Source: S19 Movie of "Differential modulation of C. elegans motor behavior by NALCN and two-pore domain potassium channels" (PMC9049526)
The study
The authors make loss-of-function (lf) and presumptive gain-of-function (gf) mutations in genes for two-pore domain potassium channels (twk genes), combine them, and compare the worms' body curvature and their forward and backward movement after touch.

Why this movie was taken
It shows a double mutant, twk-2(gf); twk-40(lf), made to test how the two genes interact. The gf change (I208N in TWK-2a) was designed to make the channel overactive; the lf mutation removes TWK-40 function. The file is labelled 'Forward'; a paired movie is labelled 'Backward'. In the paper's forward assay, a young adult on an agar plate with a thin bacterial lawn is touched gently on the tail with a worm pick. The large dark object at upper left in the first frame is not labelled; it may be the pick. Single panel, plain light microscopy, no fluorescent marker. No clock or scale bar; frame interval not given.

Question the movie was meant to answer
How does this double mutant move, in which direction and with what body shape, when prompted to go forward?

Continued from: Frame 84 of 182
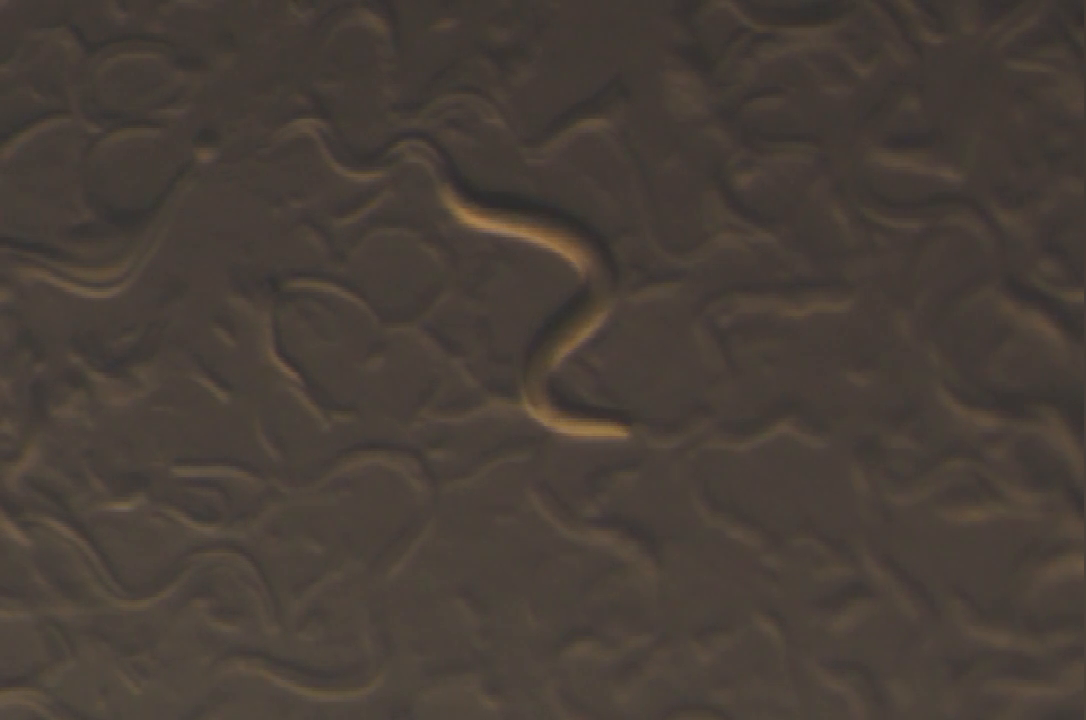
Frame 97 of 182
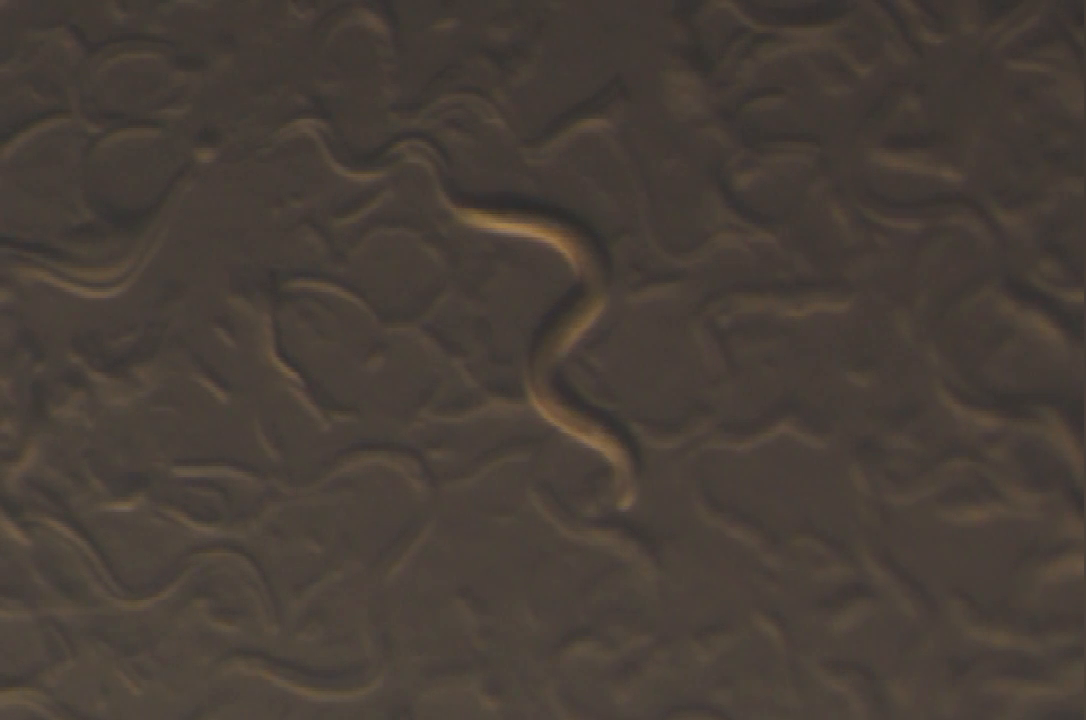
The worm completes the handover that had only begun: neck muscles on the opposite side now contract and start the third half-wave seen at the head. The tip begins to turn around frame 88, then the bend deepens steadily until the head points well away from its former heading. The earlier counter-bend began around frame 37, so this half-cycle takes about 50 frames, during which the body travels roughly four-tenths of its length. One half-cycle cannot show how tightly head oscillation and propulsion are coupled, but both continue together here, as in wild-type crawling, despite both mutations.

The tail withdraws more slowly than before, by well under a tenth of a body length along its furrow, with no reversal. The older neck bend opens as the body just ahead of it swings round, so trunk muscles are not keeping the full depth set by the head. Wild-type bends are also largest near the head (PMC8560089); overactive TWK-2 might add to this by damping motor circuit cells, but this worm alone cannot separate the two.

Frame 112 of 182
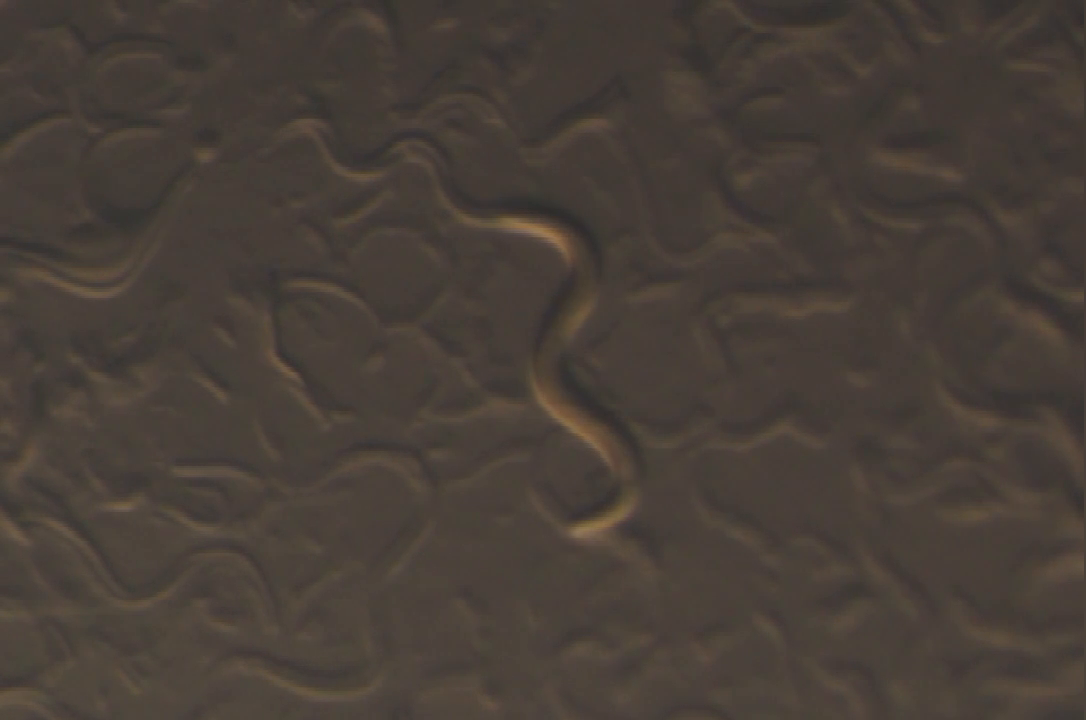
The worm deepens its third half-wave while running forward: neck muscles keep contracting on the same side as the first head bend, so the head curls from a partial turn at frame 97 to about 110 degrees by frame 112. Its deepening is smooth, with no pause or reversal, as the tail withdraws along its furrow by about a tenth of a body length.

Both sides of the neck have now produced bends past a right angle. A steering bias toward one side is therefore less likely than generally deep head swings, which could reflect greater motor excitability from TWK-40 loss, though wild-type foraging or steering could still overlap.

The older bends sit near mid-body and about three-quarters of the way back, and they flatten slightly instead of holding exactly to the track. B-type relay probably continues, but weakens toward the tail. That is normal to a degree, so any contribution from overactive TWK-2 remains unproven.

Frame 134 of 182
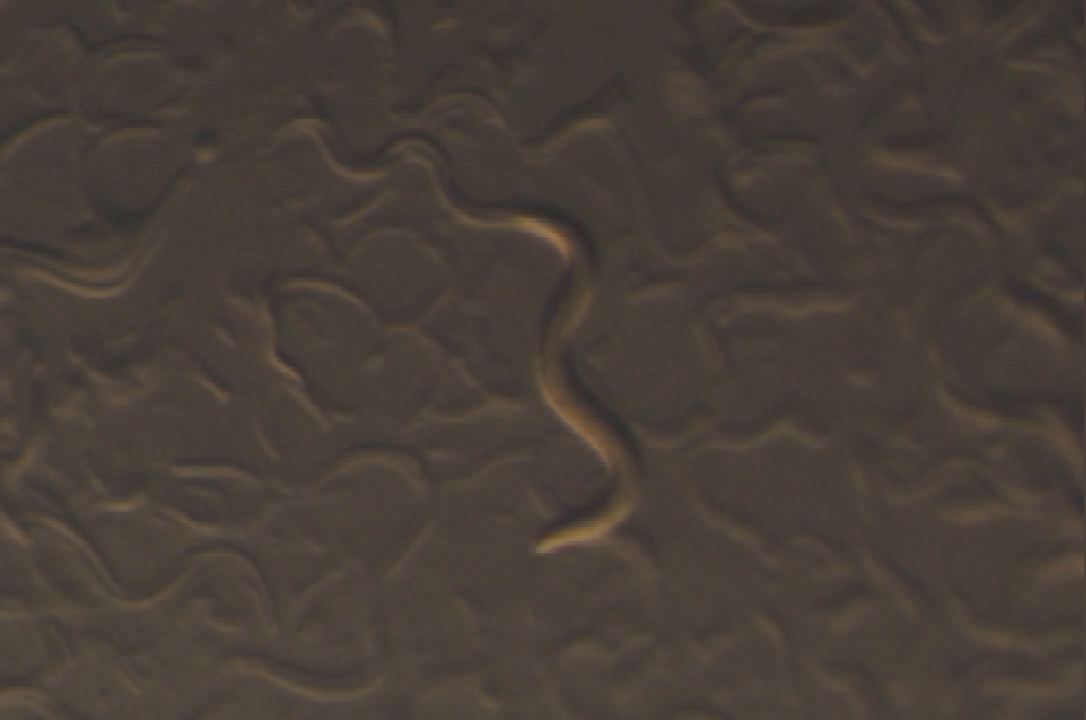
The worm ends its forward run. The tail withdraws by only about four hundredths of a body length and then stops at about frame 122; from there to frame 134 the tail and both trunk bends hold their places on the lawn. In wild-type worms touch-evoked forward drive also fades, so this may be AVB and B-type output declining normally. Damping by overactive TWK-2, or rising AVA excitability from TWK-40 loss, could contribute, but no reversal appears.

The head is still active as travel ends. Neck muscles on the contracted side keep deepening the curl, to about 120 degrees near frame 123, and the head then swings outward as they begin to relax, with its tip turning slightly the other way from about frame 127. That slight turn is not a counter-bend, so no new half-wave is established.

The stopped trunk keeps two alternating bends, so the body is neither straight nor coiled.

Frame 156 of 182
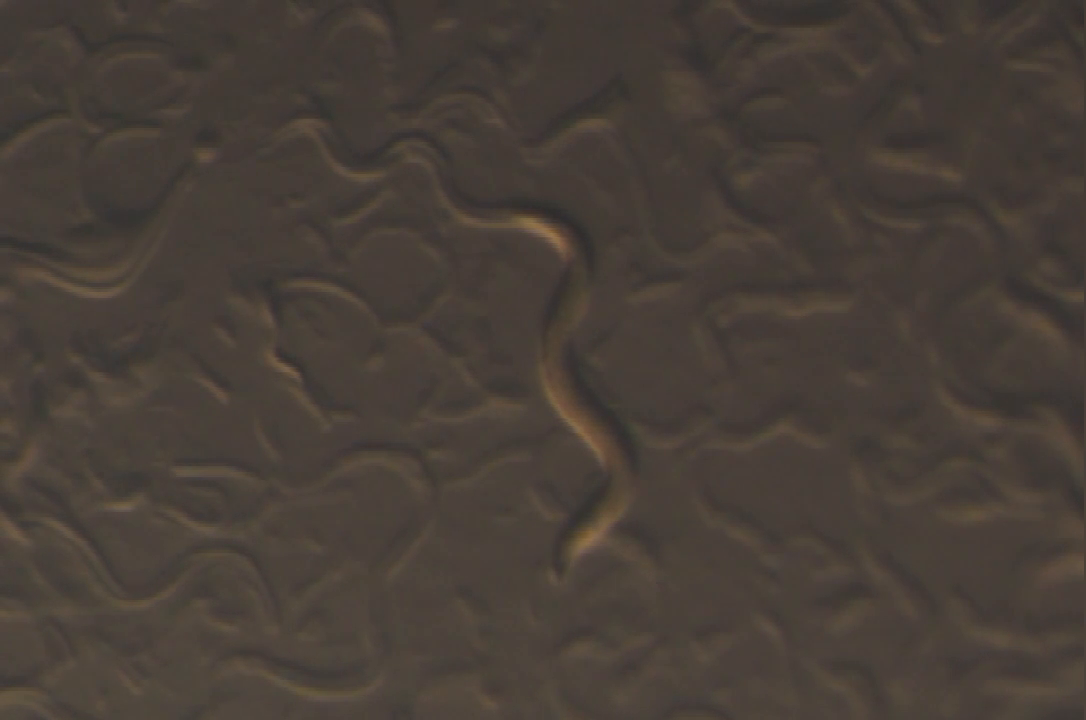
The worm is not travelling, but its head motor system is still active. The tail and trunk bends hold their places along the track, while the head swings steadily outward, reducing its bend from about 115 degrees to about 85. From about frame 149 the tip also turns slightly the other way, without forming a full counter-bend.

Neck muscles on the previously contracted side are probably relaxing, perhaps with some contraction opposite near the tip. Head bending therefore continues without propulsion. In other work on wild-type worms, head and body rhythms can also separate (PMC5780042).

Because the trunk keeps its alternating bends, fading AVB-to-B-type drive is more likely than a general collapse of posture. Overactive TWK-2 could promote this stall, but so could normal decay of the touch response, or a balance between AVB and AVA before a reversal. No retreat is visible in this interval.

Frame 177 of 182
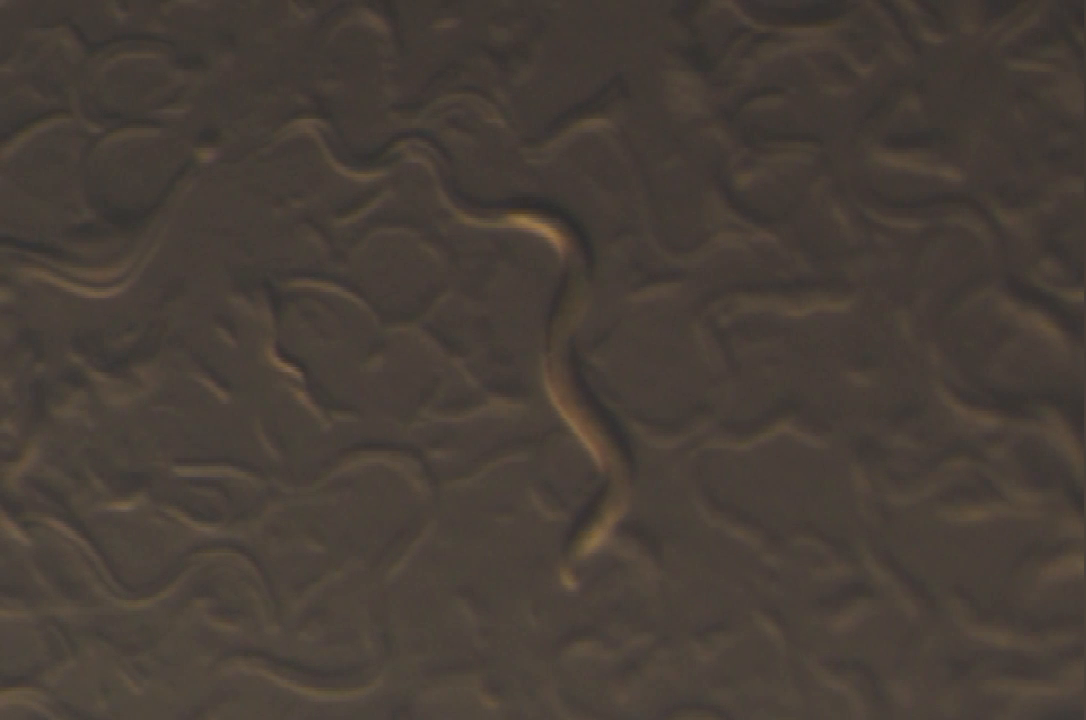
The worm stays stalled, with its trunk holding alternating bends in place along the track, but both ends make small movements. The head tip is still turned slightly outward until about frame 163, reaches forward and straightens by about frame 167, draws back a little by frame 173, then turns slightly outward again by frame 177. As the head draws back, between about frames 168 and 175, the tail tip also slips back along its furrow by about two hundredths of a body length.

In wild-type worms, RMD and other head motor neurons drive such foraging movements without needing forward drive. Here head circuits probably remain active while AVB-to-B-type output is too weak to propagate bends. The tail slip could be posterior muscle relaxing and the tail lengthening, or the first sign of backward drive through AVA and A-type neurons. The trunk between does not move back with it, so this is not an established reversal.

The retained posture shows that stopping did not collapse the body into a straight or coiled shape. Overactive TWK-2 could favour this pause, but fading touch drive would look the same.

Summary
The worm crawls by contracting one side of its body wall while relaxing the other and passing these bends tailward. In wild-type worms, AVB and B-type motor neurons drive this forward wave, whereas AVA and A-type neurons drive reversal.

Here the probable pick touches one end at frame 1; frames 1 to 11 repeat one held image. The other end, very likely the head, is bent by frame 12, and the worm starts moving headward at about frame 14. By frame 32 it is clearly advancing. The head switches sides from about frame 37 and again from about frame 88, and the trunk bends stay nearly fixed on the lawn while the body slides through them. By frame 97 the tail has left a sinuous furrow, showing that the body largely followed its head's path.

The run ends at about frame 122, after roughly three-quarters of a body length. From then on the trunk holds gradually flattening bends while the head tip still moves. Between about frames 168 and 175 the tail tip slips back by about two hundredths of a body length, without the trunk following.

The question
Prompted to go forward, this double mutant goes forward, with no established reversal. Its body is sinuous, neither straight nor coiled: head bends pass a right angle (frames 59 to 84 and 112 to 134), while trunk bends are more moderate and flatten during the stall. Frames 14 to 122 show the run, most clearly 32 to 112; frames 122 to 177 show the stall.

The movie answers the descriptive question clearly for this animal, but the genetic interaction only partly. Retained forward waves show that overactive TWK-2 does not abolish propagation when TWK-40 is absent. The study's companion forward movies help: the twk-40(lf) worm bends deeply along its whole trunk, whereas this worm's trunk bends are nearer those of the wild-type worm. That suggests overactive TWK-2 offsets much of the deep trunk bending caused by TWK-40 loss. It is one animal each, and a twk-2(gf) single mutant, known timing and more animals are needed.

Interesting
1. The head keeps moving after the body stalls (frames 122 to 177), so head circuits can outlast forward drive. The observation is firm; its link to genotype is weak, since wild-type worms also forage while paused. Calcium imaging of RMD, AVB and B-type neurons across all four genotypes could test it.

2. Head bends are much deeper than posterior ones. Loss of TWK-40 might excite head or neck motor neurons while overactive TWK-2 damps the trunk, which would fit the deep trunk bends of the twk-40(lf) worm. But wild-type bends are also largest near the head (PMC8560089), and steering deepens head bends. I hold this tentatively. Segment-by-segment curvature measurements and cell-specific restoration of TWK-40 could test it.

3. The stalled trunk keeps alternating bends, though shallower than at frame 97, and the tail tip then slips slightly back. Graded motor neuron output may be holding muscle tone, or the worm may simply rest in its track; the slip may be posterior relaxation or weak backward drive. Silencing motor neurons with light during a pause, and imaging muscle calcium, would separate active holding from passive posture.

